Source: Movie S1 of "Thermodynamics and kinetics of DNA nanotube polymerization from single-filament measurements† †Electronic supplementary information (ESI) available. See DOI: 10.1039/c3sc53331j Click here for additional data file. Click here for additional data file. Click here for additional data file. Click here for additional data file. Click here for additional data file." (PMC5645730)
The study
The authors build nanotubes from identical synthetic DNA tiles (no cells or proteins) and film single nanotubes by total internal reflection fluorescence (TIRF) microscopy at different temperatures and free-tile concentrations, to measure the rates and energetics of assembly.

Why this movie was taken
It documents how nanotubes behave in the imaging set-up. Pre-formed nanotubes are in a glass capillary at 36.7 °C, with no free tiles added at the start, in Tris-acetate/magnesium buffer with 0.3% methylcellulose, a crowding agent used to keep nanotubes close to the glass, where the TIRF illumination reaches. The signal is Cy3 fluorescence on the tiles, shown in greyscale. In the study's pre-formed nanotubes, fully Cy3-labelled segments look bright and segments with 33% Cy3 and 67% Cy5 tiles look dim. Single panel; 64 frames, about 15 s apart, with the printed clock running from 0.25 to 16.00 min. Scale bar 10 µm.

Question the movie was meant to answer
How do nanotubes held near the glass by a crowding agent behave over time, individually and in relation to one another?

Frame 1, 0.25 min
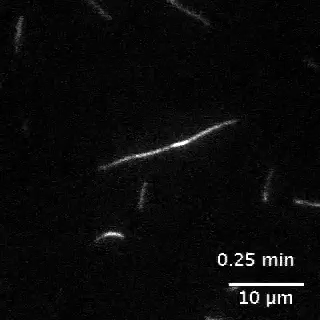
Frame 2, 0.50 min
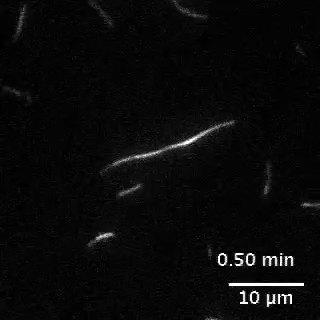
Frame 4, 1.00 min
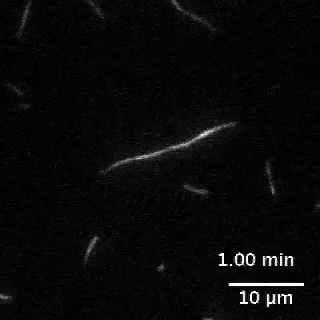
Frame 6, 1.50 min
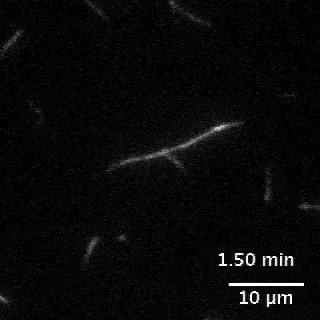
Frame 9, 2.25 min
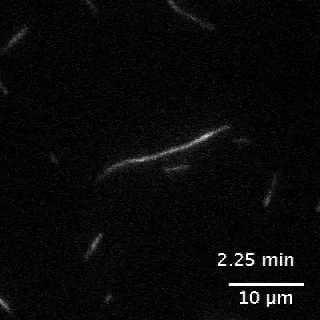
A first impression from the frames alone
A bright stretch moves back and forth along the long nanotube, as a short second tube sliding on it would. Seen: a bright stretch of roughly 1-2 µm changes its distance from the tube's own upper tip, reaching the tip near 2.75-3.00 min, returning to about 4 µm away, and reaching the tip again by 9.50 min. A weaker patch lower down does not follow it. Inference: a short tube is held sideways but diffuses lengthwise. Long pauses alternate with moves of 1-3 µm between frames, so the sliding may be intermittent rather than smooth. A fixed label or bleaching would not reverse in this way.

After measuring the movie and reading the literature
Short DNA tube slides along a longer one
In a crowded solution a short DNA nanotube lies against a long one, slides back and forth along it with long rests, and finally seems to come off the long tube's tip; the authors describe such sliding in the movie's own caption, but not the rests.

Limits first: the movie has one colour, so two tubes cannot be shown directly, and the upper short tube is already in place when filming starts.

DNA nanotubes in methylcellulose are pushed against the glass and against each other, because packing together leaves more room for the crowding polymer. The question was whether a bright stretch on the long tube is a second, short tube sliding on it.

It almost certainly is. Straightening the long tube in all 64 frames shows that the host's own bright and dim regions stay put while two extra patches move over them, 2 of 2 on this one host. The upper patch starts about 7 µm from the upper tip, reaches the tip at 2.00 min, makes a brief excursion and is back at 2.50-3.00 min, rests near 3.6 µm until 9.25 min, then returns to the tip until 11.75 min. It narrows from about 1.8 to 1.3 µm; its total signal falls overall, but noisily. It then disappears, and a free fragment of similar brightness is beside the host. Other fragments of like brightness pass later, so that identity is inferred. The patch sticks out sideways in one frame and keeps its place when focus recovers. No travelling patch appears in 3 of 3 control tubes, one only partly traced.

The first reader's "weaker" lower patch is a second short tube, brighter in total from frame 19. It is seen docking, moving independently and leaving, which is a direct positive control.

None of this is new in kind. The caption for this very movie says short tubes joined the long one, slid lengthwise while shrinking, and dissociated. Its arrows follow the lower tube; the upper one is visible but unmarked. The crowding explanation is the authors' and is not tested here.

What I did not find in the paper is the rhythm of the sliding. With the choice of window corrected for, simple diffusion at one constant rate gives rests this still in about 2% of runs or fewer, for both short tubes. That supports uneven mobility. It does not show its cause: sticking, a preferred site, host bending or the local polymer cage are all open, and there is one path per tube at 15 s sampling. A two-colour movie at about one frame per second with many pairs would settle it.

Verdict: observation and interpretation both hold, with corrections to the timing and the lower patch; the sliding itself is already in the source paper.

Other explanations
For the moving patch: 1) Fixed bright Cy3 band: about 1%. The host has fixed bands (brighter from about 3 to 14 µm), but A crosses them and returns; bands in 3 of 3 control tubes do not wander. 2) Height or focus change in the evanescent field: about 2%. A keeps its place through the refocus at frames 31-32, though height may add to brightness noise. 3) Contour or tip-finding error: about 1% for the whole effect; it does affect frames 35 and 48, but the movement is visible by eye. 4) Bleaching: under 1%, cannot reverse. 5) Folded host tip: about 1%, cannot explain a patch 7 µm inside. 6) One short tube replaced by another between frames: 3-5%, mainly in frames 8-13, where 3 µm jumps occur; no such exchange is seen.
For the rests: sticking contact between tubes; a preferred site at the host's dim-to-bright junction near 3 µm or at the tip; host bending or a local methylcellulose cage; chance. The data do not choose between them.

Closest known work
Nearest: PMC5645730, the source paper (opened): same movie, same joining, lengthwise sliding, shortening and release. Left as new: only the tracks of A and B and their uneven mobility.
PMC9134502 (opened): crowders including methylcellulose bundle DNA filaments; same attraction, no pair sliding in the passages read.
PMC11268426 (opened): stronger depletion changes sliding in motor-driven microtubule bundles; there sliding is active.
Not opened, from search results only: PMC5899135 (DNA origami filaments slid by gold nanocrystals; driven), PMC2443286 (methylcellulose bundles F-actin; rheology), PMC3510455 (RecA filament diffuses on DNA).
From memory, untested: studies of sliding friction in depletion-bundled actin and microtubules; my search returned nothing relevant.

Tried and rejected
Mean squared displacement of A climbs to about 7 µm² and levels off; one bounded path does not separate diffusion types. First pause test used windows picked by eye (A 0.3-1%, B 1.7%); replaced by the window-corrected test. First S4 trace failed on the page border; the repeat worked only in part. No shrinkage rate fitted, because A's signal is too noisy and does not fall steadily. The host lengthens by about 1.3 µm around frames 18-20 with a hook at its lower tip; possibly end joining, not pursued.

